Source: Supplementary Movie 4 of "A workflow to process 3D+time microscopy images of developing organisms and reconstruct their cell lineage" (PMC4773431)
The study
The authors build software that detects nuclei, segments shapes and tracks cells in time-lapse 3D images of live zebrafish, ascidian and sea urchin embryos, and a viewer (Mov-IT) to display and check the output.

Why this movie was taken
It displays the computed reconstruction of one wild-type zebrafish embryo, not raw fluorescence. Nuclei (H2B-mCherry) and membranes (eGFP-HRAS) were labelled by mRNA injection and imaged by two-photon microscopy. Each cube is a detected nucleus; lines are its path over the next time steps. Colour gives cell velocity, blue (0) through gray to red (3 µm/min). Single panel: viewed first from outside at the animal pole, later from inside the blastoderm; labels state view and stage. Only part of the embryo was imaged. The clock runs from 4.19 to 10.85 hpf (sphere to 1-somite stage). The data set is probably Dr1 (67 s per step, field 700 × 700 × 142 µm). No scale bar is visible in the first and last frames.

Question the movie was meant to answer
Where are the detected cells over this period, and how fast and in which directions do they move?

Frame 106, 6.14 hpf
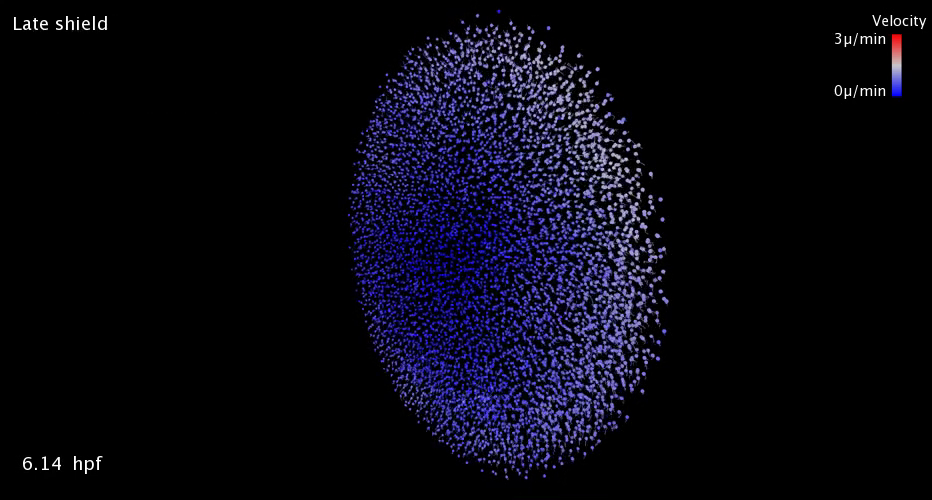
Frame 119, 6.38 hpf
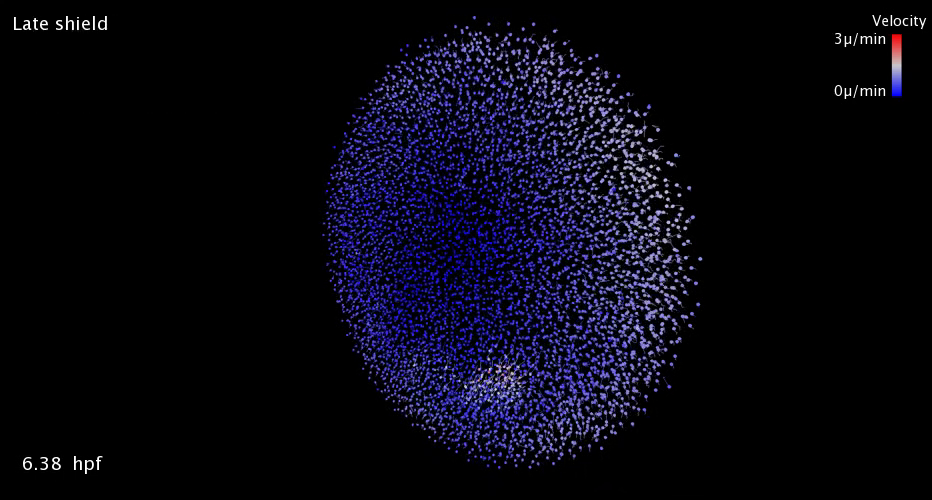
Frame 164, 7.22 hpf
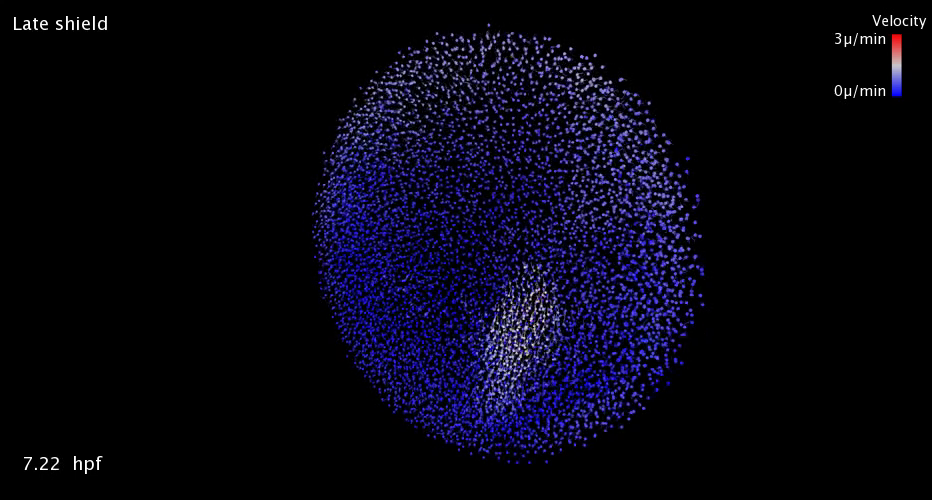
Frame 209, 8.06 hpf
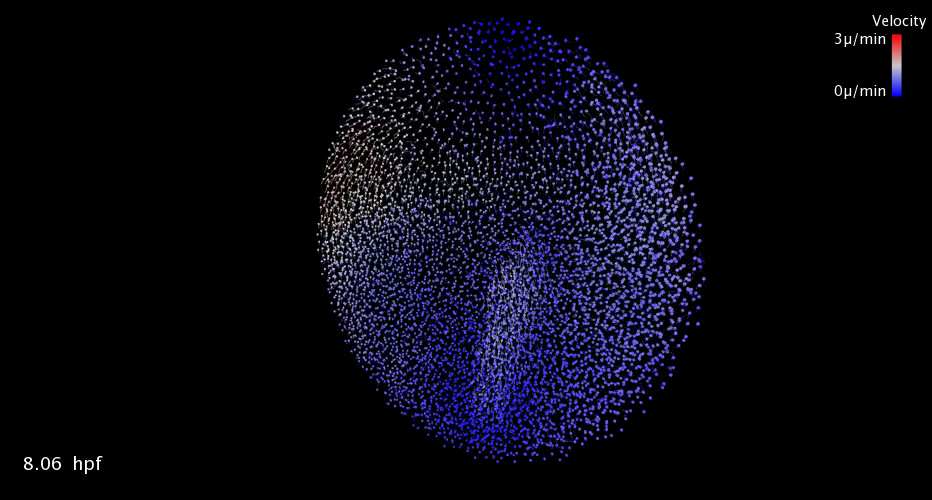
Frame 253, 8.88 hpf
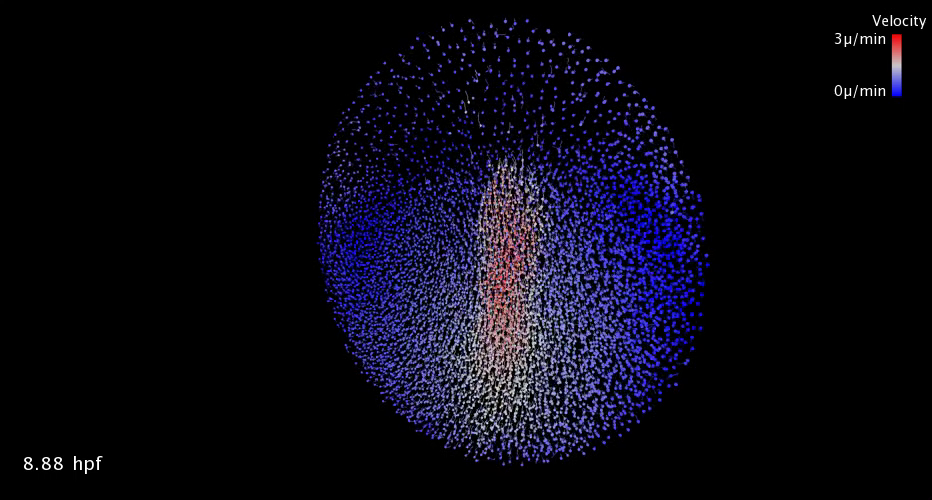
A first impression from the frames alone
The axis stalls between two bouts, with its front slower than its shaft. Seen: the bright tongue at 7.41 hpf nearly loses its speed contrast by 7.61-7.80, while surrounding cells, especially on the far wall, speed up. Around 8.0 hpf the leading cap is slower than the shaft behind it, and by 8.17-8.38 the front moves again. Established: prechordal plate migration and notochord extension are separate processes, and neural ectoderm can flow against the mesendoderm. Inference: the lull may be a handover between the two, a real stall of the leaders against opposing tissue, or only a change of reference frame caused by embryo drift. A slower front than shaft inside the same column is not expected from uniform drift, though a roll could grade speed along it.

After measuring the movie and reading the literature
Embryo roll exaggerates a stall in axis growth
The growing body axis of one zebrafish embryo seems to stall for about half an hour, but much of that is the outer cell layers turning toward the dorsal side under the microscope; measured against its neighbours the axis keeps moving, with only its front slowing by about a third before recovering.

What cannot be tested comes first. There is one embryo, no fixed outside mark, and only projected positions. The strict test, that axis speed relative to neighbouring tissue stays constant, fails for the front: it drops 34% (95% CI 24-44; 3 windows of 10-17 tip cells).

The lull is real in the display. Tip colour falls from about 1.2 to 0.4-0.5 µm/min and later recovers, while the far wall speeds up. In a second movie of the same embryo, with the inner layer labelled, the tip drops 59% and the shaft 46%.

Much of this is shared motion. As the axis slows, cells beside and ahead of it start to move dorsally. Superficial nuclei in the raw-data movie, which spread mostly outward before 7.2 hpf, move dorsalward in 4 of 4 rim sectors at 7.32-7.54 hpf and in 3 of 3 trackable sectors from 7.76 to 8.43. This layer does not normally converge dorsally (established knowledge). A sphere fit gives a roll near 3 mrad per step at 7.56-7.93 hpf, absent before 7.2 and after 8.6. A separate fit to the deep nuclei gives a similar rate at the same time.

How much this explains depends on the reference. With flanking cells, the shaft's dip shrinks from 46 to 16% and the tip's from 59 to 34%. With the superficial roll, the shaft's dip vanishes and the tip's is 11-15%, but that correction may be too large, because flanks then appear to move forward. So at least half of the stall is probably shared motion; the rest is a slowing of the front, whose size is uncertain.

The shaft therefore does not stall relative to its neighbours: it stays near 1.0 px per step until 8.0 hpf, then speeds up. The front, which led the shaft by 0.3-0.4 px per step, loses its lead. It is below the shaft in 6 of 6 windows from 7.48 to 8.04 hpf, but by a mean of only about 0.06±0.045, so 'front slower than shaft' is not established. The labelled column stops lengthening and does not resume by 8.6 hpf, which gives no sign of a handover.

Causes are untested. Ventral internal nuclei, probably of the yolk, move oppositely after 7.9 hpf, so the roll may be the specimen turning or the cell layers sliding over the yolk. Cell number is level at the same time, which may be coincidence.

No figure viewed (all six, and Supplementary Fig. 3) plots speed against time, and the text passages checked mention neither lull nor roll. The nearest paper opened describes opposing neural flows, not a wild-type axis stall.

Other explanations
(a) Real transient slowing of the front only, perhaps against rearward-moving tissue ahead (-0.38 to -0.43 px/step at 7.6-8.05). For: tip drop 34% versus 16% in the shaft relative to flanks. Against: 11-15% by superficial-roll reference; 10-17 cells; projection. 0.4 that a real front slowing above 15% exists; the opposing-tissue cause is untested.
(b) Handover from prechordal migration to notochord extension. Front and shaft recover together at about 8.0-8.15. Tip-minus-base speed falls from +0.46 (7.0-7.2) to +0.03, -0.09, -0.12, then +0.10, +0.07, +0.01: lengthening of the labelled column stops and does not resume by 8.6. The fit of the later shaft speed-up to extension cannot be tested without fate labels: 0.12.
(c) Outer layers sliding over the yolk instead of the specimen turning. Fits the opposite yolk-side motion; 0.35, not separable here.
(d) Camera motion or repeated frames: outline fixed, smooth differences, same roll in separately rendered raw data: 0.02.
(e) Tracking error: linkage sensitivity close to 98% and false links near 1% including a window at 8.08 hpf (Fig. 5): 0.03.
(f) Pause linked to the cell-number plateau at about 7-8.2 hpf (Fig. 3h, Supplementary Fig. 3a): coincidence in time only, untested.

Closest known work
Nearest opened: PMC12227548. Same: opposing rearward and forward flows along the dorsal midline in mid-gastrula neuroectoderm, dependent on mesendoderm. Different: neuroectoderm at 8.5 hpf; mesendoderm stalls only when dominant-negative Rac1 cells are transplanted; no transient wild-type front slowing and no whole-shell roll in the passages read. It cites Smutny et al. 2017 (not opened).
PMC4339552 (opened): control prechordal front averages 2.29 µm/min over an hour; no speed-time dip in passages read.
PMC8481280 (opened): curl and strain maps from 8 hpf; tissue deformation, no rigid roll in passages returned.
PMC6365057 and PMC13096779: abstracts only.
Left as new: at most a brief front-specific slowing at about 7.3-8.0 hpf in one embryo.

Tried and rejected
First Movie 11 pass admitted blue dots as yellow; redone. Column direction before 6.65 hpf unstable, discarded. Cells under the column too few and mixed for a reference, although they show the largest relative dip. Main-movie tip zone mixes layers. Main-movie sphere fit ended on the edge of its grid (R=230, x0=440), so size is approximate. Superficial-roll correction had the wrong sign in the printed table of a check, corrected; it assumes similar pixel scale between movies and ignores the oblique view of Movie 11. Peak roll varies 2.7-4.3 mrad/step with assumed sphere; corrected dips barely change. Yolk-side nuclei rejected as a fixed mark because they move themselves. My first version claimed that nearly all of the stall was reference frame; the cell-resampled test made me narrow this.

